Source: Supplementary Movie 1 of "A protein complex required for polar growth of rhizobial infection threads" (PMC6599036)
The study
The authors ask what the protein VAPYRIN (VPY) does when rhizobia, nitrogen-fixing soil bacteria, infect the root hairs of the legume Medicago truncatula. They image fluorescently tagged VPY in living roots of composite plants (transgenic hairy roots on untransformed shoots).

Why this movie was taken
It is part of the basic description of where VPY is found in root hairs. It shows three growing, uninfected root hairs on a root 3 days after inoculation with Sinorhizobium meliloti. Green is VPY-GFP, driven by the VPY promoter. Magenta is DsRed, a constitutively expressed marker of transformed cells. Bacteria are not shown in either colour. The plant background is probably wild-type A17, but the movie description does not say so. Single panel, both colours merged. Each frame is a confocal z-projection of a stack covering all three hairs; 41 images over 9 min (about 13 s apart), played 108x faster than real time. Field 100 x 125 µm; no printed clock or scale bar.

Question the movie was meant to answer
Where is VPY-GFP within these root hairs, and does its distribution change over several minutes?

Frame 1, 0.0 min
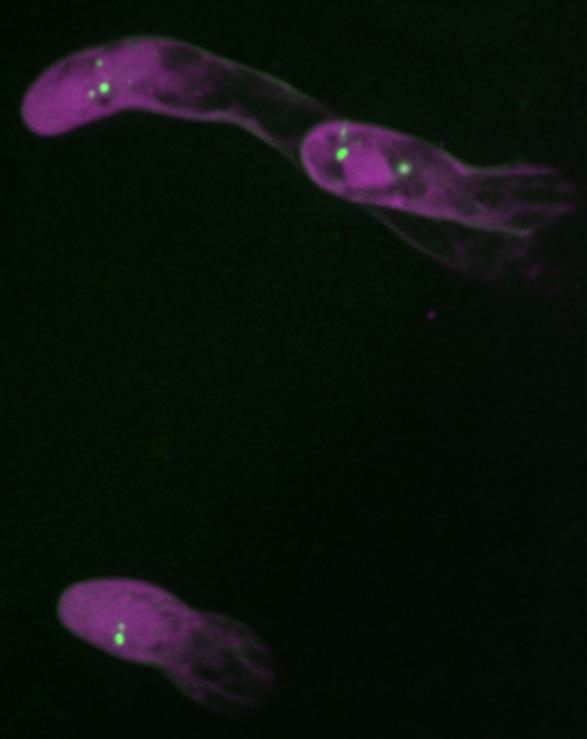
These three Medicago root hairs are single epidermal cells that grow at the tip: actin-guided streaming carries vesicles of membrane and wall material to the apex, while a large vacuole fills the shank behind. Rhizobia exploit this machinery, redirecting it to build the inward-growing infection thread. VAPYRIN pairs a VAP-like MSP domain with ankyrin repeats, which suggests a scaffold, and other work shows that infection by rhizobia and mycorrhizal fungi requires it. These hairs hold no bacteria but sit on an inoculated root. In other work native-promoter VPY is diffuse without rhizobia and gathers into puncta after inoculation [PMC9991063], so the cells have probably already responded.

DsRed reports cytoplasm-rich ends, most strikingly in the longest and the lower hair, grading into thin peripheral layers and strands around vacuole toward the base, as expected of growing hairs. In the middle hair, a compact DsRed-rich body is probably the nucleus, with vacuole-like gaps beside it.

VPY-GFP is concentrated in one to a few compact bodies per hair, over a much weaker haze. The main ones lie roughly 7 to 18 µm behind the tip rather than at the apical membrane. In the middle hair, two large ones flank the presumed nucleus, although a projection cannot prove contact, and a fainter spot sits near the cell's side. The faint signal along the cell edges could be wall autofluorescence. One frame cannot show growth or VPY movement.

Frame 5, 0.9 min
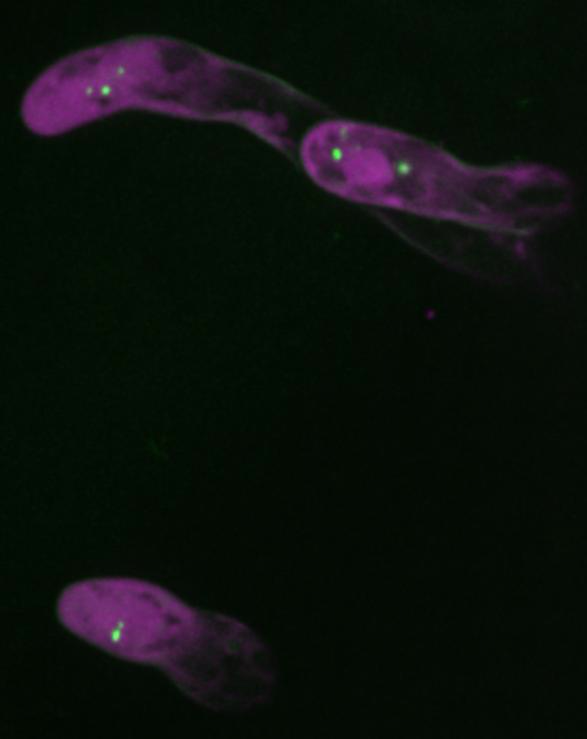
The cytoplasm is streaming while most VPY bodies barely move, so VPY-GFP is probably held in place or lies in a slower region of the cell. Toward the base of the longest hair, a lump of DsRed-rich cytoplasm builds up along one side, and the strands at the bases of the other two hairs rearrange between scans. In other root hairs, actin-driven streaming reaches micrometres per second.

In the longest hair, one small VPY body moves about 4 µm, mostly toward the base. More than half of that comes in the first 13 s, as if briefly transported or caught in a flow, while its two neighbours stay within about 0.6 µm. In the middle hair, the apical body shifts about 1 µm toward the tip, away from the presumed nucleus, while the rear one stays put. The lower hair's pair shifts slightly but remains together.

No body reaches the apical membrane, and no tip measurably advances, so growth is not yet shown.

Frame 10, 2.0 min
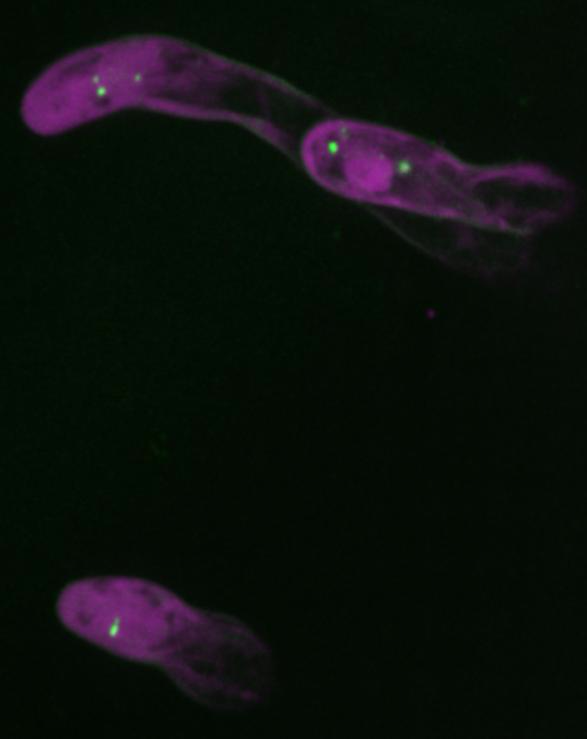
VPY bodies in the longest hair move independently, which argues against the whole cytoplasm drifting as a unit. The small body nearest the base travels another 3 µm or so baseward, nearly all within about 26 s, then almost stops. The tip-side body swings about 2 µm sideways, mainly in the middle of the interval, while its bright neighbour moves less than 1 µm. Short runs followed by pauses could reflect intermittent attachment to actin or to a moving organelle, though slow local flow would look similar at this sampling rate.

Streaming continues around them: the DsRed-rich lump near that hair's base disperses within about 40 s, and a thin strand intermittently crosses the vacuole.

In the middle hair, the apical body creeps about 1 µm farther from the presumed nucleus, while the rear body stays beside it. The lower pair shifts together by slightly less than 1 µm. No VPY body visibly forms or disappears, and the tips still show no measurable advance.

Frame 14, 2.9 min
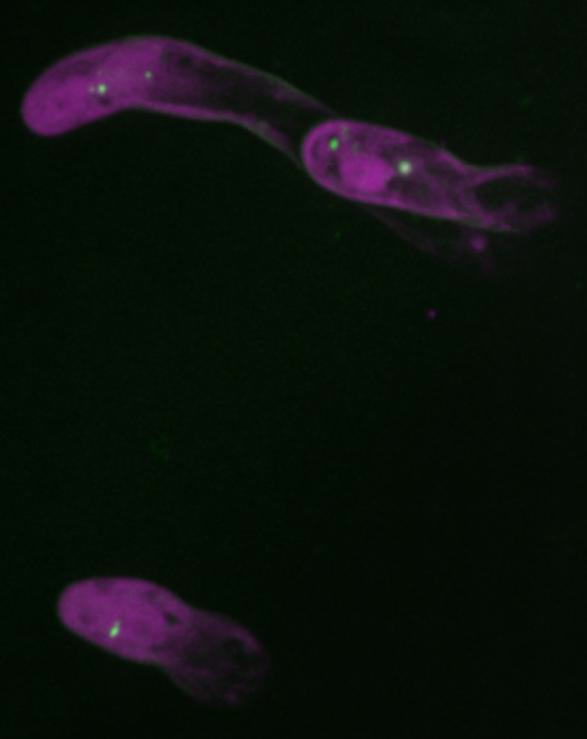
The VPY bodies still move independently of one another, as expected if each has its own local attachment or slow flow. In the longest hair, the body nearest the base moves almost 2 µm farther baseward, in two steps of about 1 µm separated by a near-pause. The small tip-side body swings about 2 µm around its bright neighbour, which shifts only about 0.5 µm, so the two may share a tether or local eddy.

In the middle hair, the apical body stops retreating from the presumed nucleus and drifts about 0.5 µm sideways. It dims while the rear body stays put and bright. The longest and lower hairs' brightest bodies dim too, and the diffuse VPY-GFP-channel haze falls in all three cells while DsRed hardly changes, so photobleaching probably contributes. The rear body is then the exception that needs explaining. The lower pair stays compact.

Streaming remains much faster: the longest hair's transvacuolar strand has gone or shrunk to a stub by 2.5 min, and a DsRed-rich lump appears near its base within one scan. No tip measurably advances, suggesting growth is slow or paused.

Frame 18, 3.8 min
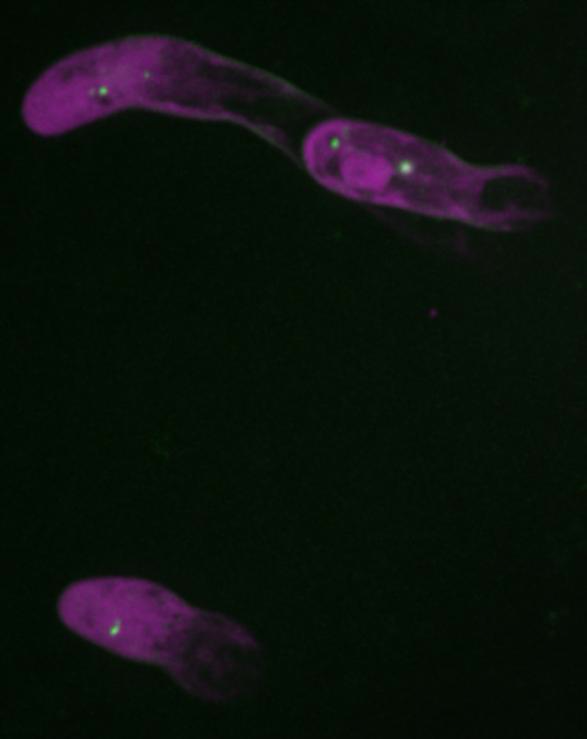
VPY-GFP is now in a quiet phase while the cytoplasm around it keeps reorganizing, which strengthens the case that its bodies are anchored. In the longest hair, the body nearest the base ends its baseward travel; it wobbles by less than about 1 µm and dims, perhaps partly by leaving the best-sampled depth. The bright body and its tip-side companion shift together by about 0.5 µm instead of swinging around one another. A DsRed-poor gap, probably a small vacuole, stays beside the bright one. As the haze elsewhere fades, a rounded patch of weaker, diffuse GFP signal about 5 µm across stands out among the three bodies. It could be the nucleus, because other work finds VPY there as well as in puncta [PMC9445082], although DsRed shows no boundary around it. In the middle hair, both bodies keep their positions relative to the presumed nucleus, and the lower pair remains in place.

Streaming continues: the DsRed-rich lump near the longest hair's base spreads out within one scan and fades. In the middle hair, part of the cytoplasmic edge bordering the basal vacuole advances about 2 µm baseward, mostly in one 13 s step.

The middle hair's rear body is also bright in the DsRed channel, as it has been from the start, unlike the apical one, so the two may differ in composition or signal source. No tip advance is measurable.

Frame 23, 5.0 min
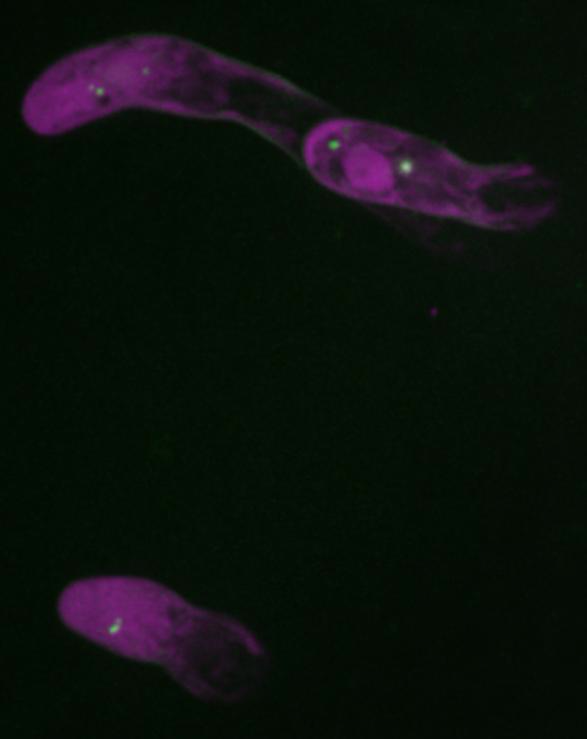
The VPY bodies remain confined while cytoplasm keeps flowing around them, extending the quiet phase and favouring local anchorage. In the longest hair, all three VPY bodies shift by less than about 1 µm. The bright one dims and its companion becomes easier to see, so the two look more alike; small changes in depth, with continued bleaching of the bright one, could explain this as well as VPY exchange. The small vacuole-like gap stays beside them.

In the middle hair, the presumed nucleus becomes somewhat rounder while its edges along the hair shift by no more than a few tenths of a micrometre, and the rear VPY body stays put, so this change does not test whether the two are coupled. The apical body does not fade further overall, although the haze around it still does, so steady VPY loss is a poor explanation for its earlier dimming. The lower pair also holds position.

Streaming persists: DsRed-rich cytoplasm extends baseward into the longest hair's vacuolated shank. Beside the middle hair, probably in that shank's continuation beneath it, a lump builds until 4.5 min, then disperses. The tips still do not measurably advance within the interval.

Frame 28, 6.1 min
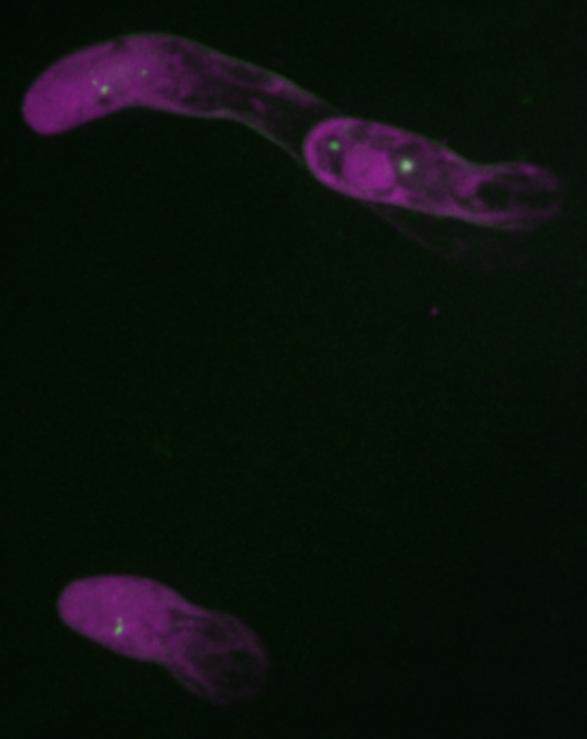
VPY bodies move slightly again, mostly with their nearest neighbours, as loose local units rather than as one drifting cytoplasm. In the longest hair, the bright body creeps about 0.8 µm baseward, mainly after 5.4 min, while its companion moves a similar distance but more sideways. Their spacing widens from about 1.6 to 2.1 µm, so slow local flow or a loose link fits better than a rigid shared tether. The third body barely moves. The vacuole-like gap moves less than the pair, suggesting that they are not rigidly coupled to it.

In the lower hair, the brighter body shifts nearly 1 µm baseward while its partner stays nearly in place, so the pair pivots without separating. In the middle hair, both bodies hold position beside the presumed nucleus.

Streaming remains faster and more changeable. In the longest hair's shank, a DsRed-rich lump appears at 5.6 min, spreads within one scan, and is followed by two smaller ones, while cytoplasm on the opposite side thins. Strands at the other hairs' bases also rearrange. The tips still do not measurably advance within the interval.

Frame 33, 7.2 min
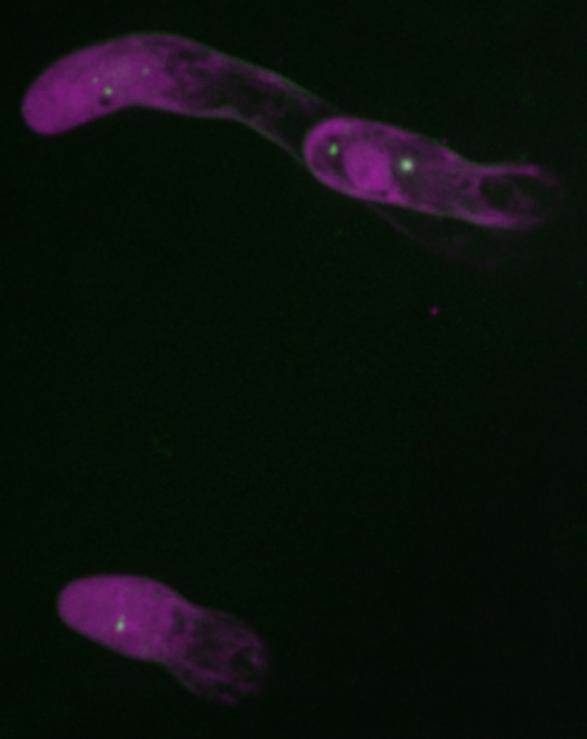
The VPY bodies keep making small, local moves, and the longest hair's pair loosens further, which argues against one tether holding its two members. There, the bright body creeps another 0.7 µm or so baseward while its fainter companion nearly stays put, widening their spacing from about 2 to 3 µm. The third body barely shifts. Separate attachments in slow-moving cytoplasm would explain this better.

In the middle hair, the apical body holds still until 7.0 min, then shifts about 0.6 µm sideways and looks elongated. It could have moved during the scan, changed shape, or separated slightly from an unresolved neighbour. The rear body stays fixed beside the presumed nucleus. The lower pair shifts by less than 1 µm without separating.

Streaming goes on: lumps in the longest hair's shank stretch out and disperse, and strands around the other hairs' basal vacuoles rearrange, leaving small DsRed-rich patches near the lower hair's base. No tip measurably advances within the interval.

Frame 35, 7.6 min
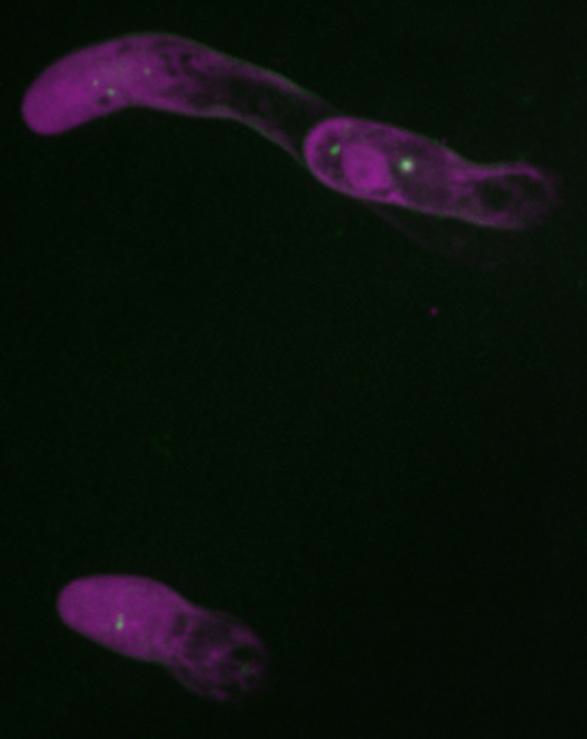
The middle hair's apical VPY body stays elongated through three successive scans and becomes more oblique while its centre moves only about 0.3 µm. Motion during a single scan is therefore a poorer explanation than a turning, non-spherical body or two unresolved neighbours. The rear body stays round, bright and fixed beside the presumed nucleus.

In the longest hair, the bright body creeps another 0.5 µm or so, mostly baseward, and dims, while its companion moves a similar distance sideways and the third body barely shifts. The bright body also draws slightly away from the vacuole-like gap, further evidence against a fixed link between them. The lower pair holds position.

Streaming and vacuole remodelling remain faster. In the middle hair, cytoplasm thickens into a strand along one side of the basal vacuole while thinning on the other. Small DsRed-poor pockets, probably vacuole lobes, sharpen where the longest hair's shank begins, and the lower hair's basal strands regroup into patches. No tip measurably advances within the interval.

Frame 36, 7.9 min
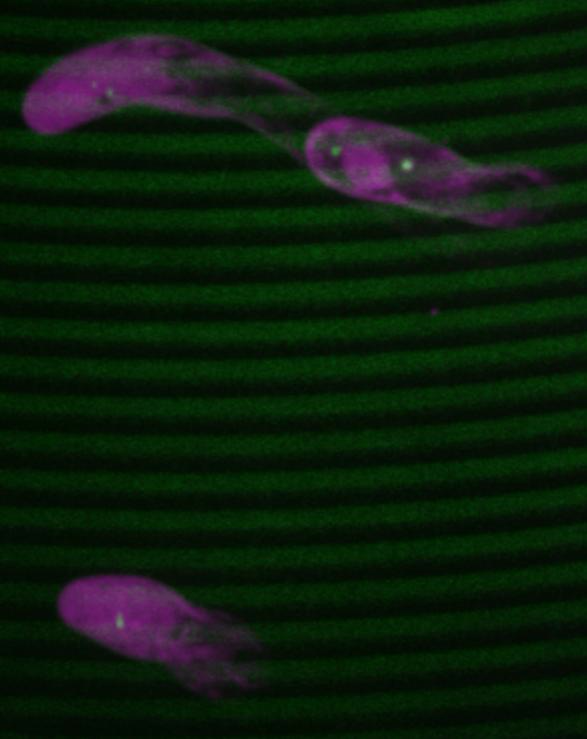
The VPY bodies stay where they were, so VPY-GFP remains in the same few confined sites and does not spread through the cytoplasm. The bands of diffuse signal also cross the empty medium, so they are stray light or interference rather than VPY released from the bodies.

In the middle hair, both bodies keep their places on either side of the presumed nucleus, shifting by no more than about 0.3 µm. The apical one looks rounder again, which fits a non-spherical body turning in depth or two unresolved neighbours lining up, though the bands could hide a faint extension. The longest hair's bright body pauses in its baseward creep beside the vacuole-like gap, and its companion stays nearby. Its third body is too faint against the bands to judge. The lower pair holds position.

Cytoplasmic strands at the hair bases look rearranged, but the bands make fine changes there unreliable. The tips still do not measurably advance.

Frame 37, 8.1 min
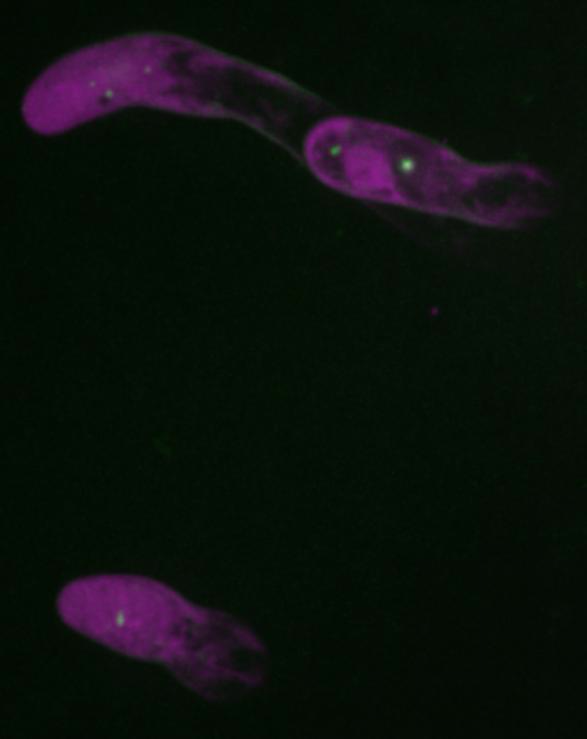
VPY-GFP is still confined to the same few bodies, and now that the interference bands have gone the cytoplasmic haze is no stronger than before them, so the banded scan reflected no release of VPY. The longest hair's third body is clear again close to its earlier place, where the cytoplasm-rich end meets the vacuolated shank. The bright body and its companion stay beside the vacuole-like gap, shifting by no more than about 0.6 µm since 7.6 min.

In the middle hair, both bodies stay within about 0.3 µm of their earlier positions around the presumed nucleus. The apical one again looks somewhat elongated and oblique, so the bands may have hidden its shape at 7.9 min, although a real turn and return is also possible. A persistently non-spherical body or two unresolved neighbours would both fit. The lower pair makes the clearest move, shifting about 0.5 µm sideways in one scan, toward the hair's midline, without separating.

DsRed-poor vacuole lobes and the strands between them are sharper at the hair bases, but how much they remodelled during the banded scan cannot be judged. No tip measurably advances within the interval.

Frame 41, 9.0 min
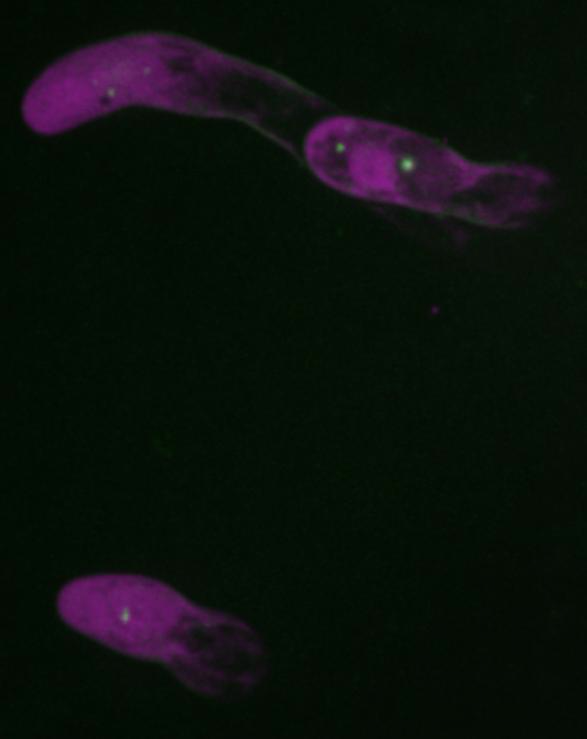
Most VPY bodies still move by small, local steps, and the clearest one now accompanies the presumed nucleus. In the middle hair, the apical body shifts about 1 µm, mostly baseward and after 8.3 min, as the nucleus's tip-facing edge draws back by slightly less. The rear body stays put, so the nucleus comes closer to it; shared cytoplasmic flow could explain this without a tether. The apical body also becomes rounder in scans without bands, so turning or two unresolved neighbours aligning is plausible. The lower pair creeps about 0.9 µm together, partly baseward and partly toward the hair's midline, while the longest hair's bodies move less than about 0.5 µm.

Basal strands and vacuole lobes keep remodelling faster.

Over nine minutes, VPY-GFP stays in a few persistent, subapical bodies that reposition without visibly dispersing or reaching the apex. Growth too slow to see from note to note does emerge over the whole period. Allowing for specimen drift of about 1 µm, the longest and lower tips advance about 0.6 to 0.7 µm, whereas the middle tip does not. All three hairs hold compact VPY bodies, so these do not obviously depend on how fast the tip extends. The movie cannot identify the compartment.

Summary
Root hairs grow at the tip, using actin-guided delivery of membrane and wall material, and other work shows that rhizobial infection requires VPY. In these uninfected hairs on an inoculated root, VPY-GFP occupies a few compact bodies within the subapical cytoplasm, over a much weaker haze. Other work finds such puncta only after inoculation [PMC9991063], so the cells have probably already responded to rhizobia.

The largest change comes early. By 2.9 min, one small body in the longest hair has travelled about 8 to 9 µm, mostly baseward, reaching the border with the vacuolated shank, where it stays. From 2.9 to 9.0 min most moves are small steps, although these add up to about 2.4 µm for the lower hair's pair, mainly across the hair. The middle hair's rear body stays beside the presumed nucleus, while its apical body moves away early and partly returns after 8.3 min.

Cytoplasmic strands and vacuole lobes remodel throughout, often between scans, so VPY bodies are probably anchored or in slower cytoplasm. Most bodies dim, and the haze near the longest hair's tip falls to about a quarter, while DsRed drops by less than a fifth there, so photobleaching is likely. Allowing for specimen drift, the longest and lower tips advance about 0.6 to 0.7 µm; the middle tip does not.

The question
The movie answers the question partly. VPY-GFP is clearly concentrated in a few subapical bodies per hair, not at the apical membrane (0.0 and 9.0 min). This overall pattern persists, but individual bodies do reposition: compare 0.0 with 2.9 min in the longest hair, and 2.9 with 9.0 min in the lower hair. The main bodies remain traceable, although a faint spot near the middle hair's side is hard to see by 6.1 min. Fading makes transfer of VPY between the bodies and cytoplasm impossible to judge. The movie's legend calls the bodies nucleus-associated; the frames show this arrangement best in the middle hair, but projections cannot establish contact. The movie does not identify the compartment, what moves it, or any effect on growth. In mycorrhizal cells, VPY puncta matched none of several endomembrane markers tested [PMC9445082].

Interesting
1. The middle hair's rear body hardly fades while the other main bodies do, and from the start it also appears in the DsRed channel. It could be partly autofluorescent, larger, or exchange VPY faster. Confidence is high for the difference, low for its cause. Spectral imaging, untagged controls and photobleaching recovery would help.

2. In the longest hair, a rounded patch of diffuse GFP signal about 5 µm across fades less than the haze around it and lies among the three bodies. It may be the nucleus, and the travelling body may have moved past it before stopping beyond it, at the edge of the vacuolated shank. Confidence is high for the patch and the stop, low for nuclear identity or capture, because DsRed shows no boundary. A nuclear marker, faster three-dimensional imaging and actin disruption would test this.

3. Tip growth is very slow: under 0.1 µm per minute in two hairs and undetected in the third, against averages of about 1.3 to 1.5 µm per minute in growing Arabidopsis hairs [PMC3792037]. Compact VPY bodies may therefore not require rapid extension. Confidence is moderate. Longer imaging against fixed wall landmarks, with reduced light exposure, would test this.

